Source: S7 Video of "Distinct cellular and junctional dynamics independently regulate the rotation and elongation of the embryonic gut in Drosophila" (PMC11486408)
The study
The authors combine genetics, live imaging, organ culture with inhibitors and computer models to ask how shape changes of the embryonic hindgut, a tube made of a single epithelial layer, are controlled.

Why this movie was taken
It shows the hindgut of a living embryo homozygous for baz4, a presumptive null allele of Par-3/bazooka, a gene reported elsewhere to act in germband elongation. The printed caption reads "Par-3 E-cad mutant"; the text describes only a Par-3 mutant here, so "E-cad" is probably a leftover typing error. byn-Gal4 drives myr-GFP (green, cell membranes) and RedStinger (magenta, nuclei) in the hindgut epithelium. Single panel, confocal, embryo mounted dorsal side up, anterior at the top, filming from late stage 12. One frame every 5 min for 2 h at 23-25 °C; the printed clock runs from 0 to 120 min. No scale bar is visible in the frames shown.

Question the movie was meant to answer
How do the shape, position and size of the hindgut change, if at all, over two hours in this mutant?

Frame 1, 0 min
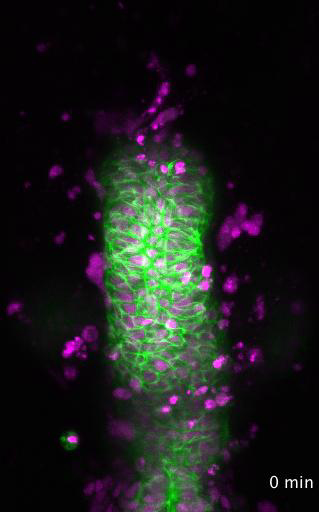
The embryonic hindgut is a tube of a single epithelial layer, apical surfaces facing the lumen and basal surfaces outward. In normal embryos, from late stage 12, it begins as a nearly symmetrical hook curving ventrally at its front end, then rotates leftward over about two hours so that its anterior part bends to the embryo's right. It also lengthens and narrows, largely by cell rearrangement. Other work ties the rotation to chiral cell shapes, Myosin ID and E-cadherin, with cells sliding past their neighbours. Par-3 scaffolds apical polarity and junctions, and helps orient cell exchanges during germband elongation. The mutant therefore tests whether rotation and elongation need it, although maternal Par-3 may persist in these zygotic mutants.

At 0 min the hindgut is a broad, nearly straight tube along the midline, not visibly turned to either side. The epithelium is still organised: myr-GFP outlines long cells running from both flanks toward a central axis, each with a RedStinger nucleus, and polygonal profiles farther back, where the optical section probably cuts cells more crosswise. The anterior end fades, consistent with it curving ventrally out of focus. Scattered RedStinger-bright bodies outside the tube are perhaps debris inside macrophages, or other byn-lineage cells.

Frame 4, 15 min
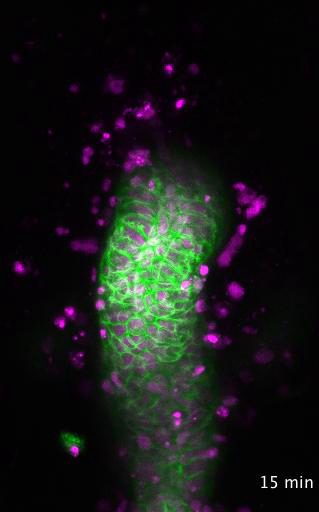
The mutant hindgut appears to be starting its left-right rotation, in the normal direction, while the whole tube slides rearward. The tube stays nearly symmetrical at first, its front beginning to skew by 10 min. By 15 min the left flank bulges outward, the right flank is indented, and the anterior part leans toward the embryo's right. The central axis where the cells converge tilts with it, so the wall itself is bending. Rolling of the whole embryo is less likely, because the posterior tube keeps roughly its original direction.

Cells along the whole visible length shift backward together, by about a quarter of the tube's width in 15 min, and the brightly labelled rear end slips out of view. The front end therefore lies farther back mainly because the gut has moved, probably with the last of germband retraction, and not only because its tip curves ventrally out of focus.

The epithelium remains continuous, with long cells still spanning the wall, so loss of zygotic Par-3 has not visibly disrupted it; maternal protein may help. Chiral cell sliding probably drives the bend. Individual neighbour exchanges cannot be followed here, but in the study's separate nuclear tracking of a Par-3 mutant, front nuclei shift leftward relative to those behind over the same period.

Several RedStinger-positive bodies outside the gut move or change shape between frames, favouring macrophages carrying debris.

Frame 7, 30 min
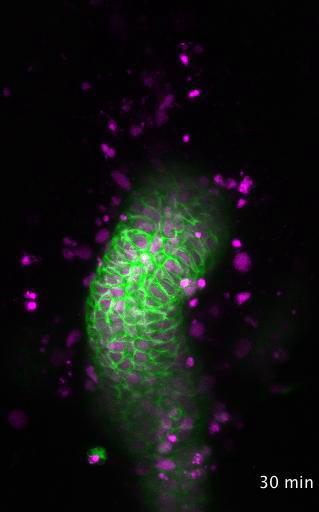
The mutant hindgut keeps rotating in the normal direction, deepening its bend steadily rather than in one jump. The left flank bulges farther out, the indentation on the right flank deepens, and the anterior part slants more clearly toward the embryo's right, making a C that is convex to the left. The rear part of the tube also slants now, so bending is not confined to the front tip. The indentation lies farther back, but the whole tube is still sliding rearward, by a further sixth of its width since 15 min, and that alone accounts for the shift.

Around the bend, myr-GFP shows elongated cells fanning from both flanks toward a tilted, curving midline. The epithelium therefore bends as a coherent sheet, probably through many small chiral cell displacements, although the section may also now cut the wall at a different level. Zygotic Par-3 is evidently not needed for the handedness of this early turn, with the caveat of maternal supply.

The bright anterior tube is about as wide as before, so narrowing is not yet evident there. The posterior part looks thinner but also dimmer, so it may simply be leaving focus.

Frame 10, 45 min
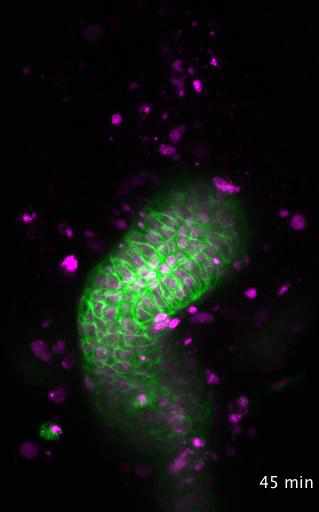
The mutant hindgut continues its normal-handed rotation, and the gentle C is becoming an elbow. The anterior limb now slants strongly toward the embryo's right, the left flank bulges slightly farther, and the right-flank indentation has sharpened into a notch lying farther back. The most posterior tube stays near the midline, so the gut itself is turning while its rear end stays put.

The epithelium takes up this strain without visible breaks. In the anterior limb, myr-GFP outlines long cells still meeting along the midline, which has swung with the limb, while cells beside the notch curve around the inner corner. This fits collective cell displacement, probably chiral sliding, though compression on the inner side could also reshape these cells.

The anterior limb is about as wide as before, so there is still no clear narrowing. A clump of RedStinger-bright bodies stays in the notch as it deepens, probably macrophages with debris carried along by the wall.

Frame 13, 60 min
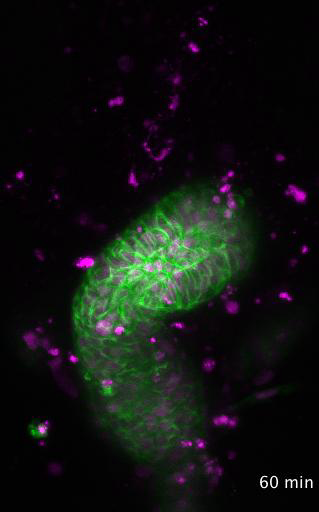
The mutant hindgut keeps rotating in the normal direction, and its elbow is tightening. The anterior limb swings further toward the embryo's right, carrying the midline where its cells meet. Its tip and the left flank advance only slightly, so most of the change is a sharper angle between the two limbs.

The inner wall stays coherent through this strain, with myr-GFP outlining long cells that fan around the corner. Behind the bend, the clear polygons of 45 min give way to fainter, streakier outlines. Cells there may be stretching or sliding obliquely, but a shallower section through the wall would look similar. Both limbs remain broad, so narrowing is still not evident.

The RedStinger-bright clump leaves the notch and crosses nearly to the left flank, mostly between 50 and 55 min, while the wall outline barely moves. My earlier idea that the wall carries it is therefore weakened; a macrophage probably crawls along the crease between the limbs, although deepening of the crease could also draw it in.

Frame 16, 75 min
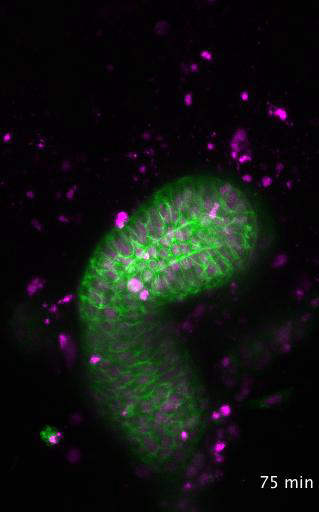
The mutant hindgut keeps its normal-handed bend, but its sideways swing has stalled. The left flank and the slant of the anterior limb hold nearly steady, so rotation has slowed or moved partly out of this plane. The gut does not stand still, however: the inner corner moves forward by about a fifth of the tube's width and the front edge by about a tenth, reversing the earlier rearward slide. The front end, previously faint, becomes a well-defined rounded cap with cells fanning around it. Rotation may be bringing the formerly ventral hook into the dorsal view, although a focus shift could do the same.

In the anterior limb, myr-GFP resolves the central axis into two parallel lines, with compact cell profiles between them and long cells outside. These lines are probably opposite apical borders, with floor or roof cells seen end-on. Such order shows that gross epithelial architecture survives the loss of zygotic Par-3. Neither limb has clearly narrowed.

A RedStinger-bright pair moves forward around the inner corner onto the anterior limb, faster than the corner itself advances. This again favours a crawling macrophage, though extruded debris remains possible.

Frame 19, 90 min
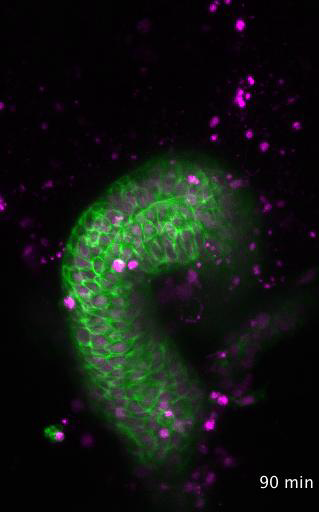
The mutant hindgut is still remodelling: after the anterior limb held its slant until about 85 min, its tip curves over by 90 min. The left flank bulges farther out, the front and inner corner shift forward, and the anterior limb lies more nearly crosswise, rounding the elbow into a hook that opens toward the embryo's right. Cells at the rear of the gut barely move, so whole-embryo drift is unlikely. Cells farther forward in the same limb move away from them, stretching that stretch of wall by about a tenth in 15 min. The rear limb also looks at least a tenth narrower than the rear tube at 0 min, consistent with convergent extension, although the section depth differs. The anterior limb has not clearly narrowed.

By 90 min the anterior tip fades, probably by turning ventrally or leaving focus. myr-GFP now shows compact, closely packed cells along the outer wall behind the bend, where outlines had looked streaky. That streakiness was therefore probably partly a section effect, weakening my stretching idea as its explanation. The apical border curves with the tube, so epithelial order persists.

The two RedStinger-bright bodies at the inner corner move forward until 85 min; then the larger drops back while the smaller keeps going. This fits motile macrophages better than passive carriage by the wall.

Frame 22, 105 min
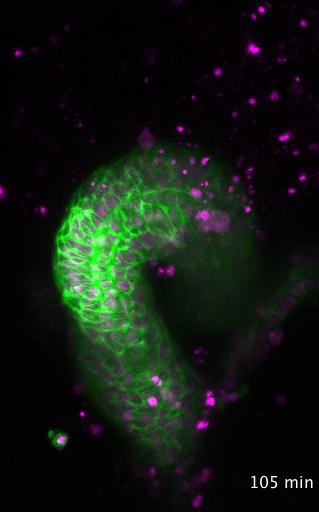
The mutant hindgut is still rounding its normal-handed hook, now slowly. The left flank bulges slightly farther and the front edge edges forward, while the rear end and a labelled body on the left barely move. The wall of the rear limb keeps lengthening as its front cells draw away from its rear cells, by roughly another tenth. A faint myr-GFP haze spreads from the anterior limb into the hollow of the hook, probably out-of-focus gut continuing to curl ventrally and backward.

By 95 min myr-GFP shows a continuous apical line running around the bend, and it persists at 100 min. Long, narrow cells span the outer wall up to it, replacing the compact profiles of 90 min. The section probably now cuts through the lumen rather than the roof, so those compact cells need not have changed shape. The flank's sharp brightening at 105 min is probably also mainly focal. Apical alignment thus survives strong bending without zygotic Par-3. The rear limb remains about a sixth narrower than the rear tube at 0 min, so narrowing there is likely, though sections at different depths could exaggerate it.

The RedStinger-bright pair seems to travel along the anterior limb toward its tip, outpacing the wall, again consistent with crawling macrophages.

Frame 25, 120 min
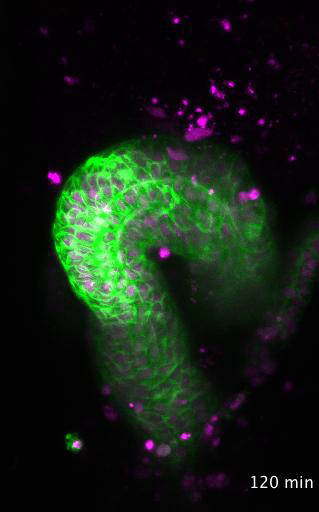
The mutant hindgut ends the two hours still deepening its normal-handed hook. The anterior limb now arches right and then backward, and by 115-120 min individual cells resolve where only haze lay at 105 min. This supports the idea that the haze was gut curling out of focus, now rising into the section or being refocused. The inner corner advances, while the rear limb and the labelled body outside shift rightward together, probably a small drift. Because the left flank stays put, it has moved farther left relative to the rear.

myr-GFP shows apical lines still curving smoothly around the bend, so the epithelium remains organised without zygotic Par-3. The same cells of the rear limb now lie about a fifth farther apart along the tube than at 75 min, and that limb is about a sixth narrower than the rear tube at 0 min. Together these point to convergent extension, although changing section depth may contribute. The anterior limb shows no clear narrowing. Rotation has clearly occurred; maternal Par-3 may contribute, and one embryo cannot exclude milder defects.

RedStinger fragments and a large dim body move forward together past the front edge, suggesting that overlying tissue carries some, not only crawling macrophages.

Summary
The hindgut is a single-layered epithelial tube that shapes itself by collective movement of its cells. In normal embryos, chiral cell sliding turns its ventral hook to the embryo's right, while cell rearrangement lengthens and narrows it (PMC5997448). In this *baz4* mutant, the tube begins broad and nearly straight along the midline. For the first 30 min the whole tube slides rearward by about 0.4 of its width, probably with late germband retraction, while the bend begins. By 15 min its front leans right, and by 30 min it forms a C convex to the left. An elbow has formed by 45 min and tightens by 60 min, while the rear stays near the midline. The anterior limb then holds its slant until about 85 min, although the bend moves forward. The elbow rounds into a hook by 90 min, and by 120 min the anterior limb arches right and then backward. Throughout, myr-GFP outlines a continuous wall, with cells ordered around smoothly curving apical borders late on. Neighbour exchanges cannot be followed here, but in the study's nuclear-tracking movie of a Par-3 mutant, front nuclei shift leftward relative to those behind, as in the wild-type tracking movie. Maternal Par-3 may support this order.

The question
The movie answers clearly for shape and position, and fairly well for size. The mutant hindgut changes from a straight tube (0 min) to a C (30 min), an elbow (60 min) and a right-opening hook (90-120 min), so zygotic Par-3 is not required for rotation or its direction in this embryo. The same rear-limb cells lie about a fifth farther apart along the tube at 120 than at 75 min, and that limb is about a sixth narrower than the rear tube at 0 min, so elongation and some narrowing are likely; changing section depth limits precision. The wild-type companion turns the same way and narrows by about a fifth. It has a rounded hook by about 60 min, against 90 min here, but with one embryo each and uncertain staging this does not show a delay. Milder defects or maternal rescue remain possible.

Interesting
First, the rear limb lengthens and narrows while the anterior limb keeps its width (75-120 min), so convergent extension may be regional. Confidence is moderate for the lengthening and low for the regional difference, because the limbs are cut at different depths; three-dimensional segmentation of tracked cells, compared with controls, would test it. An outer wall that looks thicker than the inner one at 120 min is weaker evidence of cell-height differences, since the apical line lies near mid-tube at 95-100 min.

Second, RedStinger-bright bodies move independently of the gut (50-55 and 70-90 min). They may be macrophages carrying dead byn-lineage cells. Similar bright bodies surround the wild-type gut, so they need not reflect the mutation. Confidence is moderate for motile carriers and low for any mutant-specific death; a macrophage marker, cleaved Dcp-1 staining and control counts would test both.

Third, a strand of RedStinger-positive nuclei with faint myr-GFP on the embryo's right is probably a Malpighian tubule. Faint paired haze flanks the gut from 0 min, and the right-hand one sharpens by 75-90 min and extends forward by 120 min. Paired labelled tubules flank the wild-type gut, and byn-Gal4 is a hindgut and tubule driver (PMC3898071). Confidence is moderate, because focus affects when it appears; a tubule marker such as Cut and deeper stacks would test this.

